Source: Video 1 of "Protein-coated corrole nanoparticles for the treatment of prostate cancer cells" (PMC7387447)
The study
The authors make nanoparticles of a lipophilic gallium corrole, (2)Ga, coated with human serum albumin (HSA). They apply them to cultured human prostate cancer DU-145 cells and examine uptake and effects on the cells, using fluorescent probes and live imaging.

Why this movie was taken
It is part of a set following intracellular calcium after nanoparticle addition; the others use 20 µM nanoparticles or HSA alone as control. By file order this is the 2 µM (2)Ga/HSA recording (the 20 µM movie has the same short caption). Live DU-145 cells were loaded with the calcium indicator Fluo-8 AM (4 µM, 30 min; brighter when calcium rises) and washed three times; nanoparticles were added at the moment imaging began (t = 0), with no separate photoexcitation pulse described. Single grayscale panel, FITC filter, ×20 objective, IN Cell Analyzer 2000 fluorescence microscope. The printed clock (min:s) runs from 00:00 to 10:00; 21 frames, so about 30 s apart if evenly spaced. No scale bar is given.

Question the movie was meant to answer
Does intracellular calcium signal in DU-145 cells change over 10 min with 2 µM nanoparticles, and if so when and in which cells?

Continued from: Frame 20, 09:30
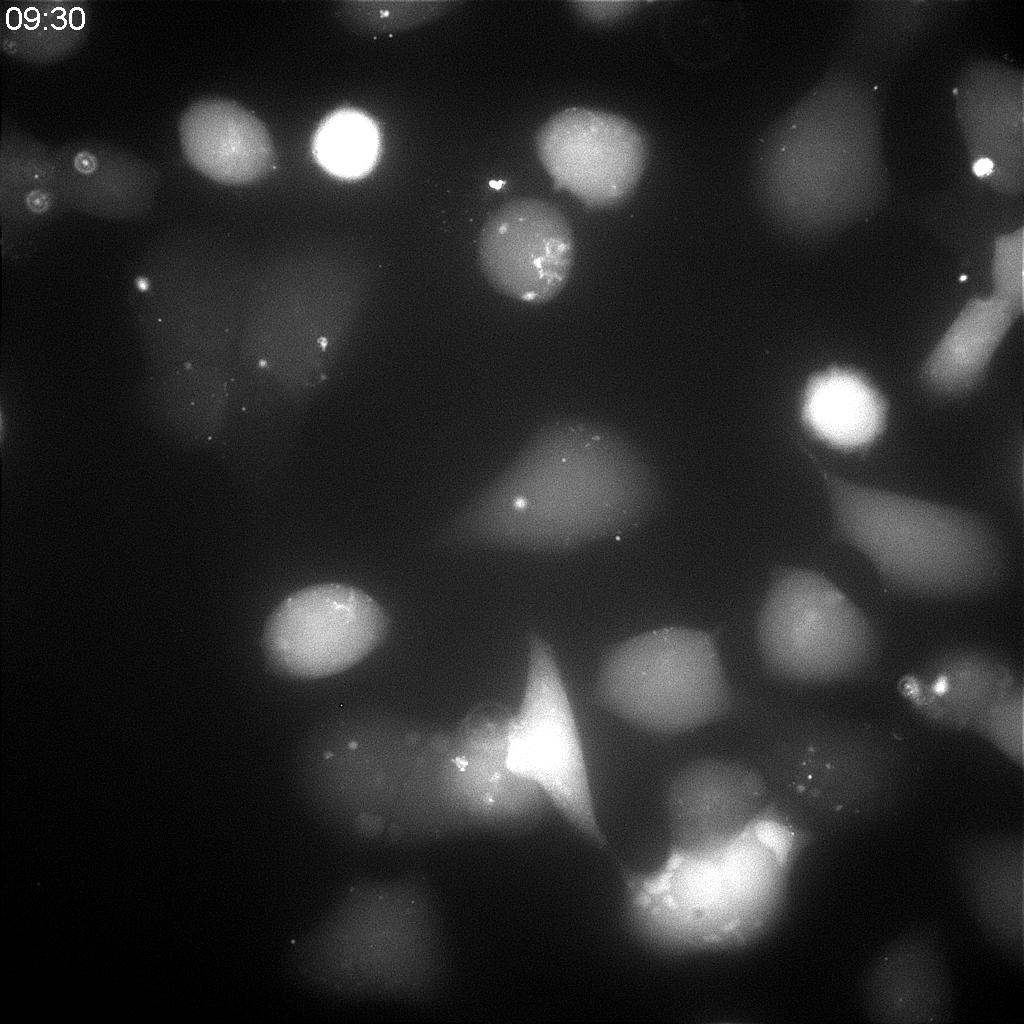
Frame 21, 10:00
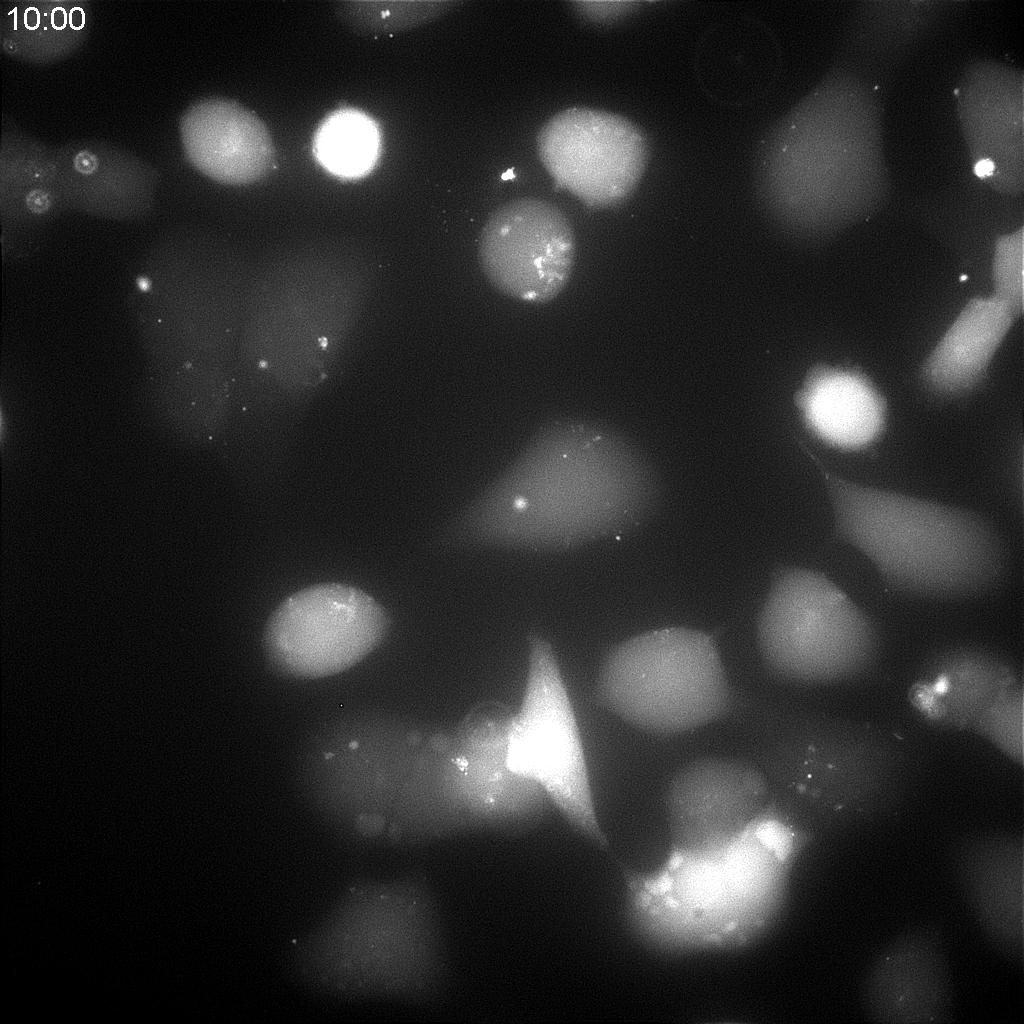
The DU-145 cells end the ten minutes well above their early Fluo-8 level in most cases, reached by a slow, unsynchronised climb rather than a spike. In the last 30 seconds there is no new surge: most cells change by a few percent either way, and the oval bright cell falls back by about 8%, so its latest gain was partly transient or a focus effect. Most cells have therefore not returned to their starting balance, while the faintest spread cells never left theirs.

The bright rounded cell above the tapered spread cell puts out another set of small knobs, on a different side of its margin from the last. Because knobs have come and gone on this cell since 05:30, rotation or refocusing is now less likely and repeated blebbing, in which pressure lifts membrane off the actin cortex, fits better. Its saturated core shrinks slightly as these knobs appear, so they do not coincide with a new whole-cell rise. In another cancer cell line calcium rises inside expanding blebs [PMC7817837]; saturation and blur would hide that here.

The large cell's folded edge and lobe are slightly crisper, still without bleb cycling. The debris at the dim cell's edge now abuts that cell's bright spot, with no clear rise in cytoplasmic Fluo-8 signal.

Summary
DU-145 cells keep resting calcium low by pumping it out of the cytosol and into the ER, so cytosolic calcium rises when entry or store leak outpaces pumping. Fluo-8 shows no synchronous spike or wave and little change by 02:00. The small rounded cell starts to brighten by 03:30; by 05:00 the spindle-shaped cell and the large cell beneath its rounded neighbour have joined it. From 05:00 the rise spreads: between 02:00 and 10:00 the polygonal, tapered and teardrop-shaped cells gain roughly 40–45%, and the spindle and large cells about 60% or more where not saturated. The very faint, widely spread pair stays flat and the spindle cell's partner dims by about 15%, so lamp drift cannot explain the pattern. The large cell's lobe and bumps are visible from 03:30 and persist without cycling. The bright rounded cell above the tapered one grows knobs that come and go from 05:30, which fits true blebbing. The cells probably experience a slow, uneven calcium load.

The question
Largely answered for the signal. Fluo-8 signal rises at 2 µM, slowly and unevenly: first in one to three cells by 03:30–05:00, then in most cells by 10:00. About 79% of cell area sampled ends more than 10% above its 02:00 level (median +29%). In the albumin-only movie the same measurement gives 5% and a median fall of 17%, so dye conversion or light exposure alone is unlikely to produce the rise. In the 20 µM movie most cells brighten to saturation, chiefly between 02:00 and 03:30, which fits a dose-dependent effect. The movies still cannot prove a calcium rise or name its source: each is one field, there is no pre-addition baseline, Fluo-8 is not ratiometric, and saturation and focus hide amplitudes.

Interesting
First, the rounded cell brightens over the same minutes in which its margin starts to bleb. Calcium could be driving blebbing, or injury could cause both; raising calcium with an ionophore exaggerates blebs in another cancer line [PMC7817837]. I am fairly sure of the association in this cell, not the cause. Chelating calcium with BAPTA or blocking myosin with blebbistatin, with membrane and death markers, would separate these.

Second, the spindle cell brightens while its touching partner dims. The partner's fall is about what cells show with albumin alone, so it may simply be a non-responder that is bleaching or losing dye, while the spindle cell responds. Why neighbours differ is unknown: uptake, pump capacity and store content are candidates. Imaging corrole and calcium together in the same cells would test this.

Third, the delay is informative. In the separate 20 µM uptake movie corrole signal is already over the cells by 02:00, and related albumin-type corrole particles reach the ER and lysosomes of DU-145 cells [PMC6381154]. A load building on those organelles could explain a late, graded rise, but this is a guess. Puncta also fade here, yet they fade about as much with albumin alone, so fading is not evidence of endosome damage. Galectin-3 recruitment, ER calcium probes and a ratiometric indicator would help.

